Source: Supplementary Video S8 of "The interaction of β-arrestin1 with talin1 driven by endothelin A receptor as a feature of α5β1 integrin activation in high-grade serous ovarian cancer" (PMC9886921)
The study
The authors place ovarian cancer cell spheroids on a monolayer of human primary mesothelial cells grown on fibronectin, film them live, and test the roles of endothelin-1 (ET-1), its receptor ETAR and integrin α5β1.

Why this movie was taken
It is the condition with ET-1 plus both drugs, ambrisentan (AMB, ETAR antagonist) and ATN161 (peptide antagonist of integrin α5β1); companion movies show control, ET-1 alone and other drug combinations. Single panel: fluorescence (magenta) over a greyscale transmitted-light image. Magenta is the dye that labelled the mesothelial cells before plating, probably CellTracker Deep Red (another setup used PKH26). The large dark mass in the centre is the unlabelled cancer spheroid, probably SKOV3, although the text also names OVCA433 and OV.GEM#20 spheroids. Methods give one image every 30 min for 24 h; no clock or scale bar is visible in the frames, and the file's frame count does not exactly match this.

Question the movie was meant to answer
With ET-1 and both antagonists present, what happens over time to the mesothelial layer beneath and around the spheroid, and to the spheroid itself?

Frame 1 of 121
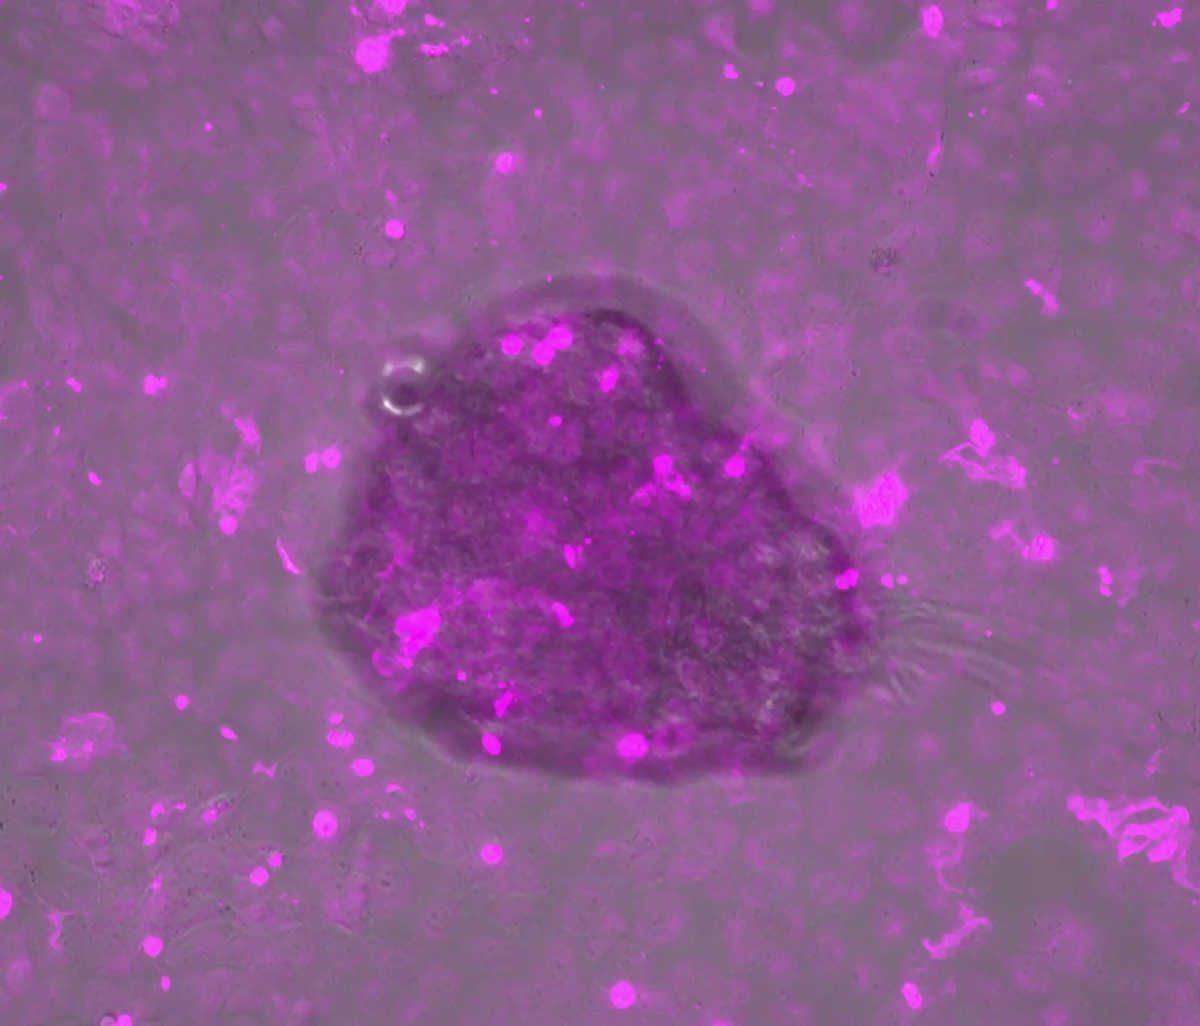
A cluster of ovarian cancer cells is resting on a living mesothelial sheet, the cell layer that lines the peritoneum and is the first barrier to metastasis there. The mesothelial cells, loaded with dye beforehand, adhere to fibronectin and to each other. In other clearance assays, spheroid cells use α5β1 integrin to grip fibronectin, pull on it with actomyosin and so displace the mesothelial cells, then spread into the gap. ET-1 acting through ETAR is thought to promote this adhesion and invasion. Here ET-1 is present, but ambrisentan blocks ETAR and ATN161 targets α5β1, so the test is whether the barrier holds and the spheroid stays compact.

At the start the barrier looks largely continuous: faintly labelled, closely packed mesothelial cells surround the spheroid, and their dye is still detected across its footprint, with no label-free hole. The spheroid is thick, dense enough to absorb transmitted light, and mostly smooth-edged, with no clear skirt of spreading cells. Fine strands at one flank could be matrix or cell processes; a single frame cannot tell. The scattered, very bright, rounded or shrivelled bodies are probably heavily loaded, detached or dying mesothelial cells and debris. They already lie far from the spheroid, so they are not evidence of clearance.

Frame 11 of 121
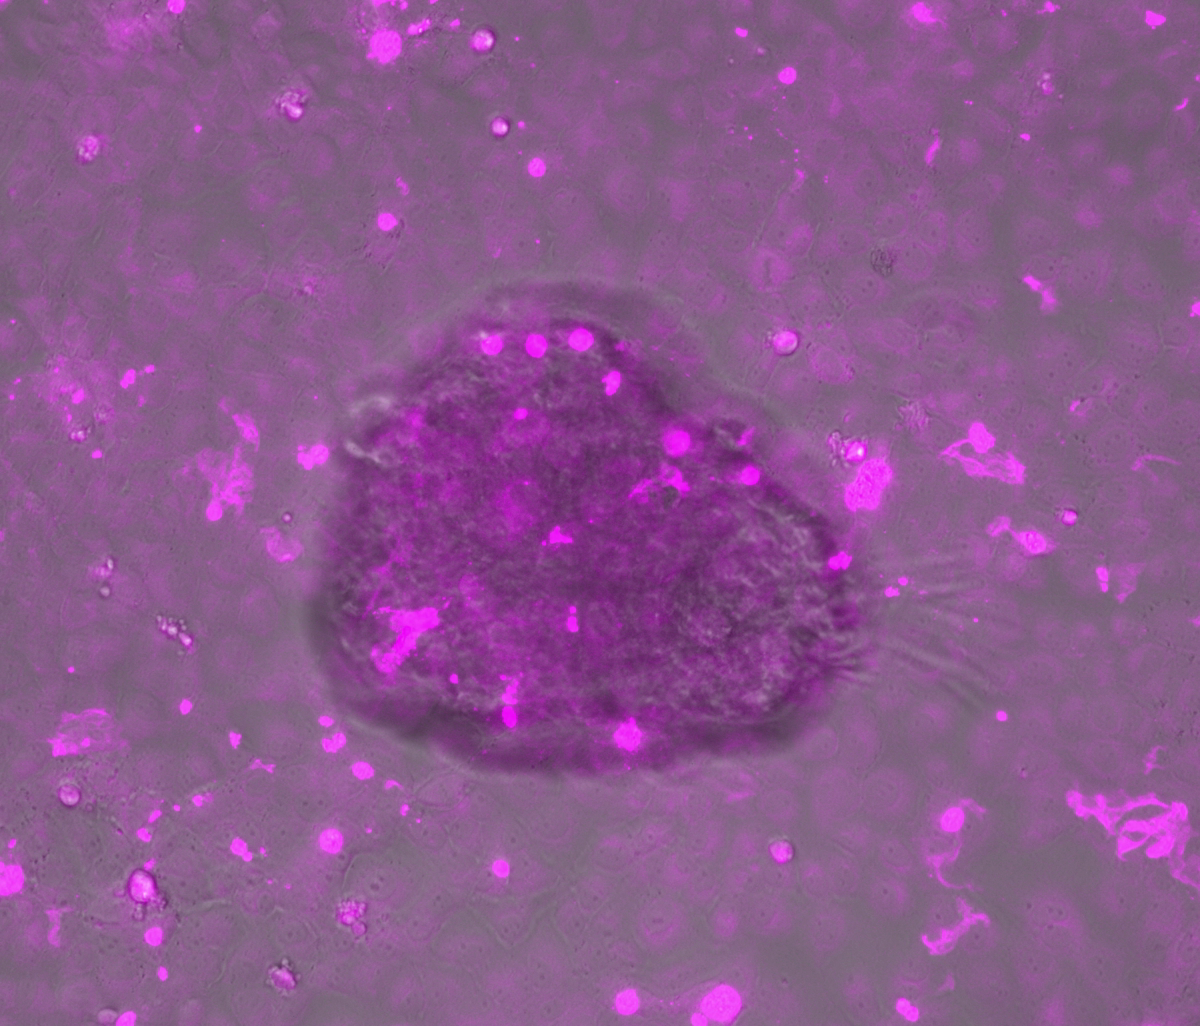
The spheroid is holding together and rounding up rather than spreading onto the mesothelium. Its footprint is nearly unchanged, but the sharp corner on its lower flank has smoothed into a curve and a rounder lobe stands out beside a shallow notch. This suggests that cohesion and cortical tension outweigh traction on the substrate, as expected if the two antagonists weaken adhesion, though a single condition cannot show that. The recording repeats one image before stepping to this one, so the rate of reshaping cannot be read.

The mesothelial barrier still looks continuous, with dye right up to the spheroid and across its footprint and no cleared hole. Around it, rounded and grainy, blebbed-looking bodies have appeared, many carrying dye; these are probably dying or loosely attached mesothelial cells, although a focus shift may reveal some. They are scattered widely, so they do not mark invasion. The strands persist but have splayed, so they are flexible structures, matrix or processes.

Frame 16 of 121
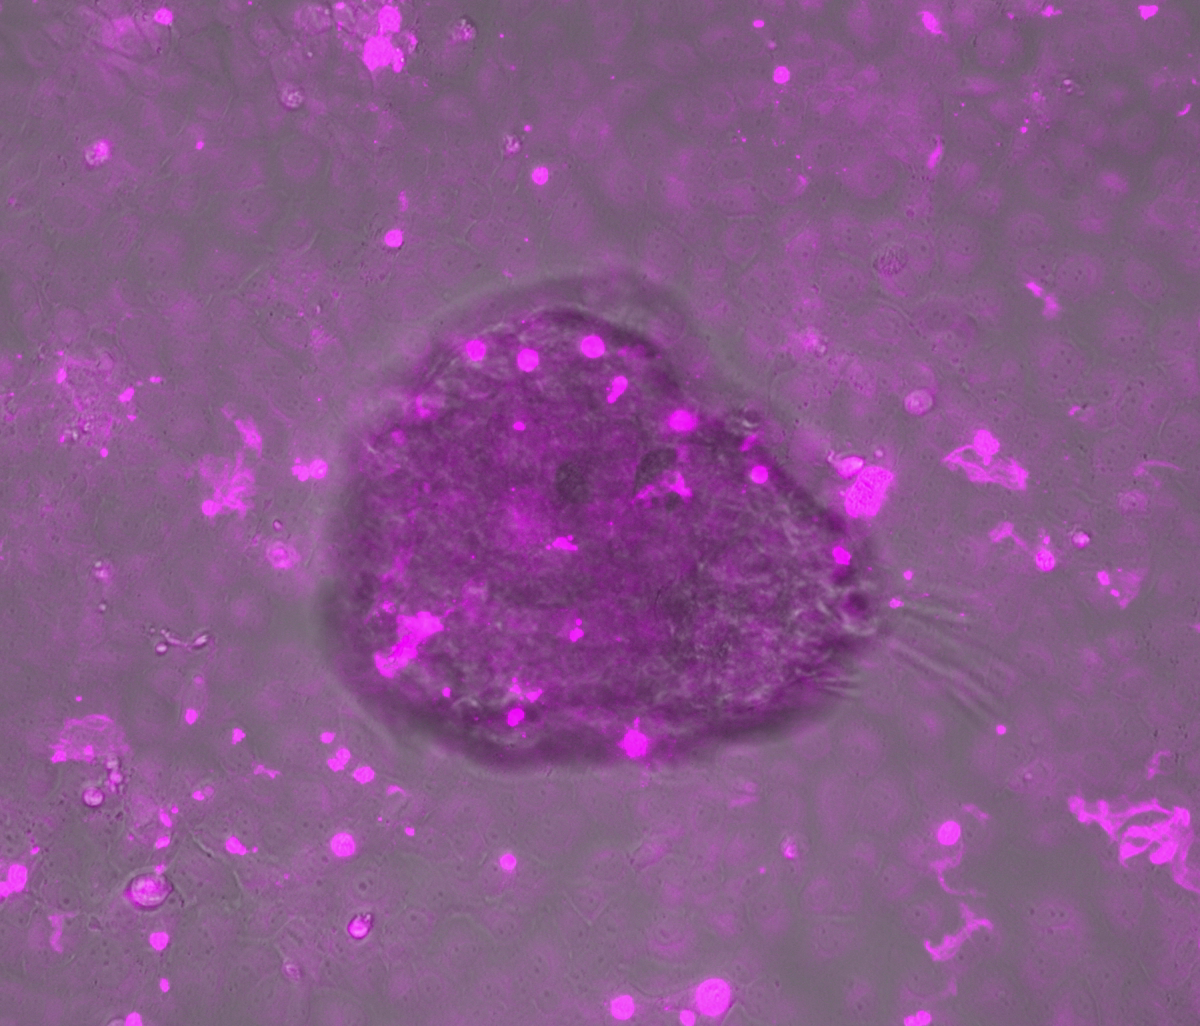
The spheroid keeps remodelling as one cohesive mass. The shallow notch has opened into an almost straight slope and the opposite flank has drawn in slightly, leaving a pear shape that tapers toward the fine strands. Cell-cell adhesion and cortical tension probably drive the smoothing. The taper may mean that the strands tether this end or that cells push outward there, so residual adhesion cannot be excluded. There is still no skirt of spreading cells.

The mesothelial dye remains continuous around and beneath the spheroid, without a broad cleared hole. Two roughly cell-sized, dye-poor patches now stand out within the footprint. They could be small gaps in the barrier, but unlabelled cells or cavities in the thick spheroid fit equally well. Three bright labelled bodies near its upper rim have moved apart while others stayed almost fixed, suggesting local rearrangement. Several loose, blebbed bodies outside have shifted or vanished, consistent with weak attachment or ongoing cell death away from the spheroid.

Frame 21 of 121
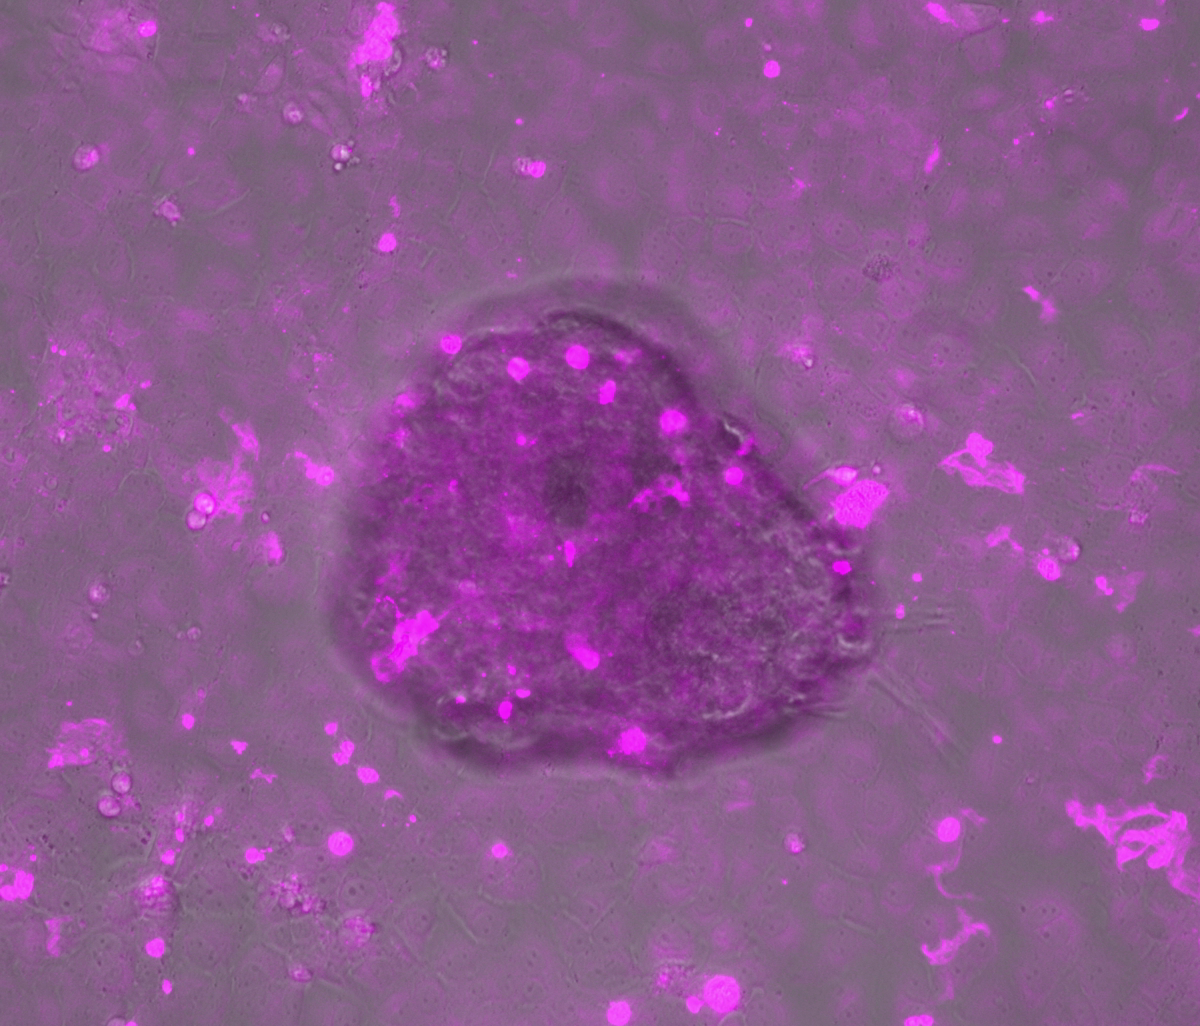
The spheroid is still remodelling as a single mass rather than spreading. Its tapered end is blunter and its far flank has drawn in slightly, while the lower margin, smooth before, is now gently scalloped. Surface cells are probably shifting or rounding up locally, perhaps under uneven cortical tension, but no skirt of flattened cells has formed. Fewer strands are visible beside the blunted end; release or retraction would fit weakening tethers, though focus could hide them.

Mesothelial dye still reaches the spheroid's edge. Of the two dye-poor patches in its footprint, the smaller is now hard to pick out by eye, but the more central one has stayed in place and grown to roughly 1% of the footprint, with labelled material all round it. That persistence keeps a small opening in the layer possible, alongside a pocket of unlabelled cells. Labelled bodies near the upper rim have moved by different amounts, supporting local rearrangement.

Away from the spheroid, two smooth, rounded cells have become grainy and more blebbed cells have appeared. This looks like apoptotic fragmentation, though no death marker confirms it, and its scatter argues against clearance by the spheroid.

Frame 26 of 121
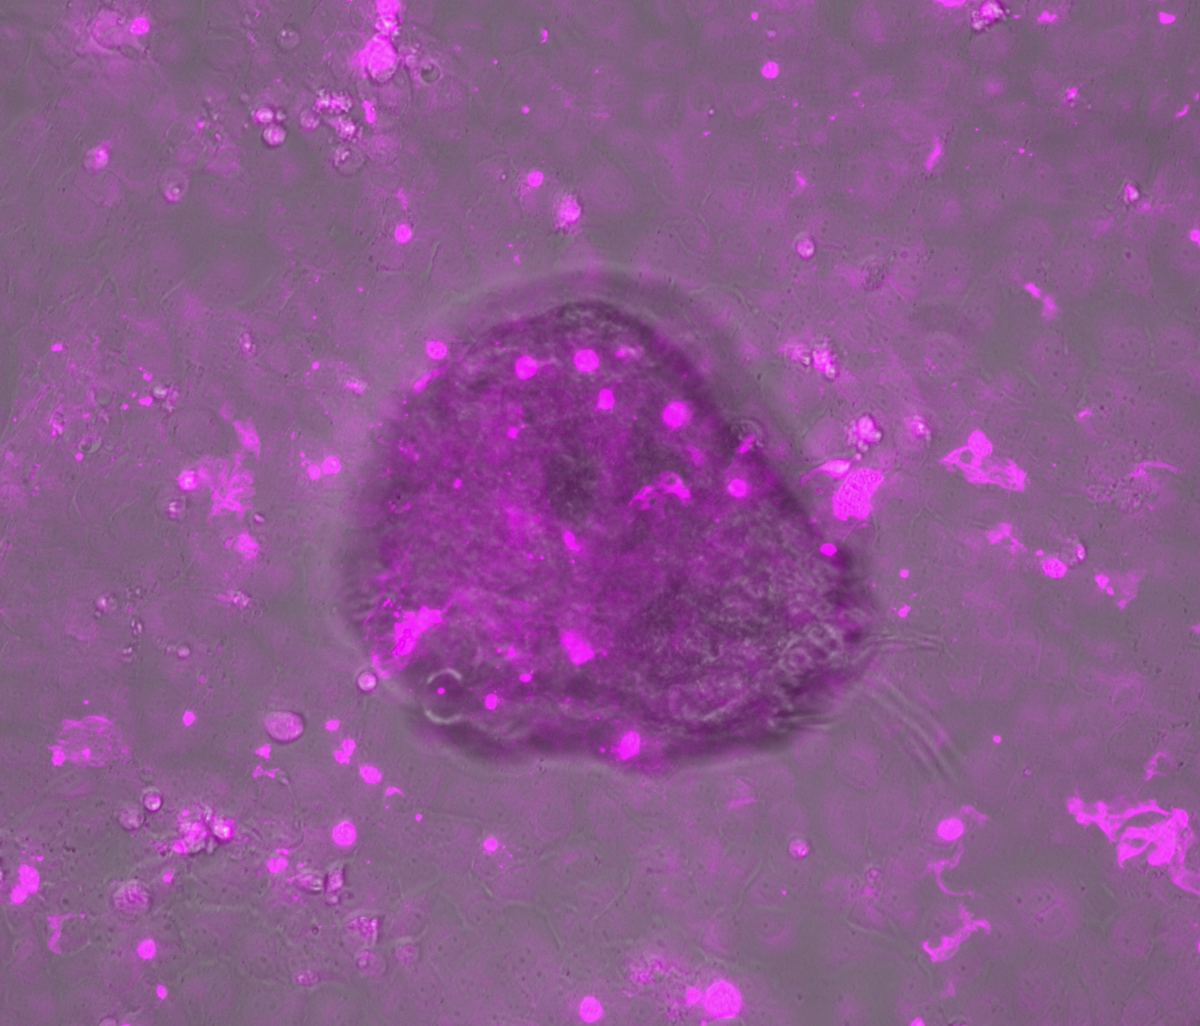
The spheroid is contracting slightly and becoming more compact, with no sign of spreading. Its flank opposite the strands has drawn in again and its margins have smoothed into a more triangular outline, consistent with cell cohesion and cortical tension outweighing traction. A large, smooth round outline has appeared at the lower margin; it may be a surface cell rounding up, a bleb or a detached cell lying on top. The strands remain and fan out clearly beside the tapered end, so the last note's suggestion of release is weakened; some tethering may persist.

The mesothelial dye still runs up to the footprint, with no opening where the spheroid edge has withdrawn. The central dye-poor patch persists and is slightly larger. The spheroid transmits about as much light there as around it, so extra tissue thickness does not explain the missing dye; a small gap in the layer or a pocket of unlabelled cancer cells fits better.

More rounded or blebbed labelled cells have appeared, some beside the spheroid but also far away, so mesothelial death or detachment probably continues without organised clearance.

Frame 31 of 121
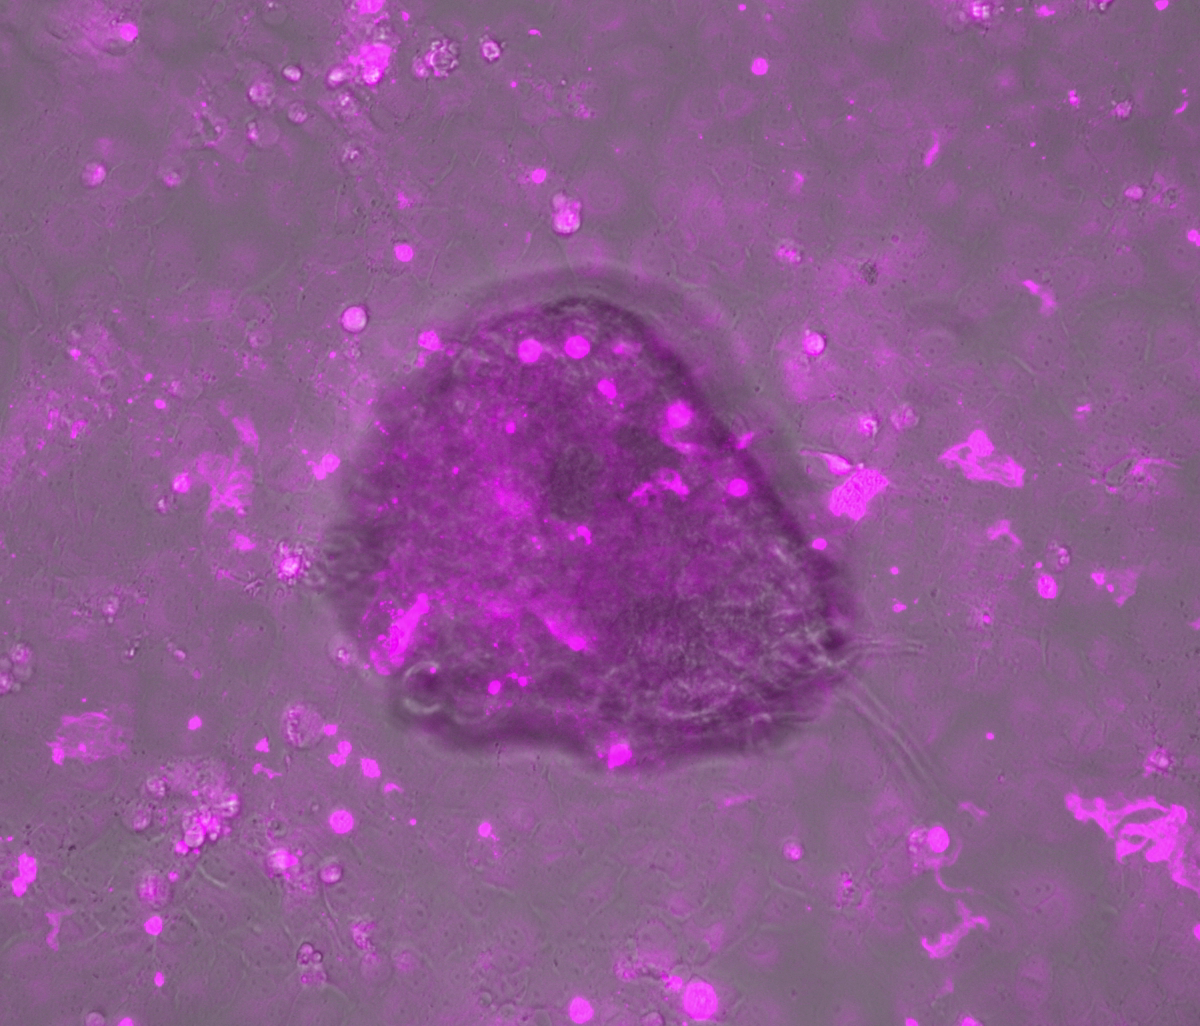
The spheroid is shifting its shape from one side to the other rather than only contracting. Its strand-bearing tip has drawn in, while the opposite flank, which had been withdrawing, now bulges outward with a frayed margin beside a blebbed, labelled cell. This may be local protrusion, surface cells loosening, or the whole mass leaning over. Labelled bodies within the footprint move in different directions, so a simple slide is not enough. The bulge is small and no flattened skirt has formed.

The strands now look longer and straighter where the tip withdrew, as if pulled taut. That supports their being tethers, so some adhesion probably survives both antagonists. The round outline at the lower margin persists, with a second beside it, which favours rounded cells over a short-lived bleb.

Mesothelial dye still meets the spheroid without a cleared hole. Away from it, a smooth oval cell has turned grainy and blebbed clusters have grown, consistent with continuing scattered cell death.

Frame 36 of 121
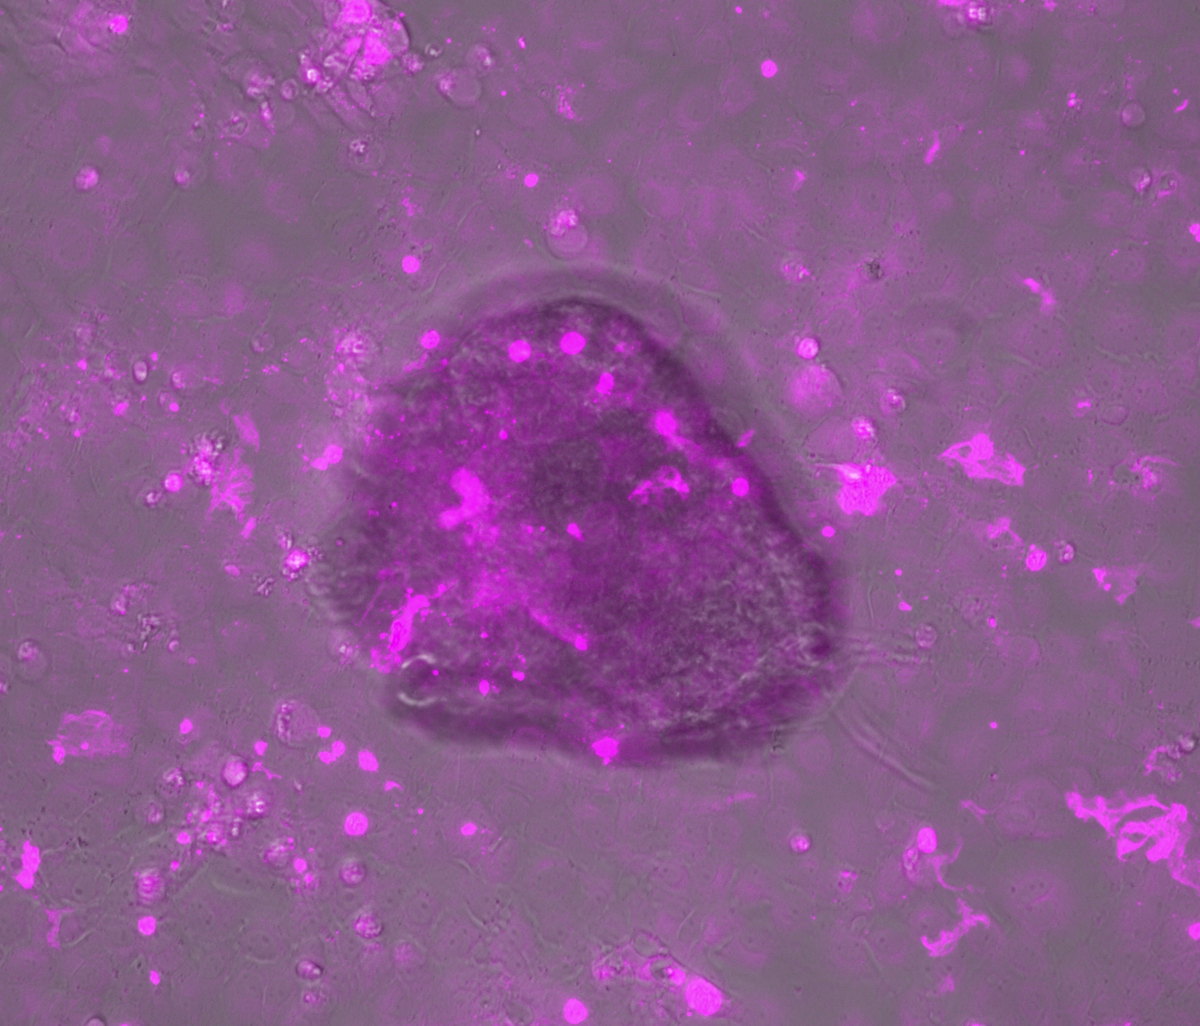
The mesothelial layer is changing more than the spheroid: the dye-poor patch under the spheroid's centre has widened by about half, while the spheroid's outline changes mainly at its tip, which has drawn in a little further. The patch stayed the same size over the previous step, and labelled material now brightens along its border, as if cells were retracting or being displaced from it; cells moving within the spheroid could look similar. The frayed bulge persists without advancing into a skirt, so it does not look like the start of spreading. The strands beside the opposite tip now curve and look fainter, weakening the last note's idea that they were pulled taut; any tether has probably slackened or shifted focus.

Within the footprint, a compact, lobed labelled body stands out near where there was only a diffuse glow. A nearby elongated one now bears thin extensions and small labelled specks. These may be mesothelial cells moving, retracting or fragmenting against the spheroid, though their depth is unknown. Dye still reaches the spheroid's edge, with no cleared ring.

A smooth, round labelled cell near the upper flank seems to have broken into grainy, blebbed material, and cells farther out carry large clear blebs. This suggests late, membrane-failing death, still scattered rather than organised around the spheroid.

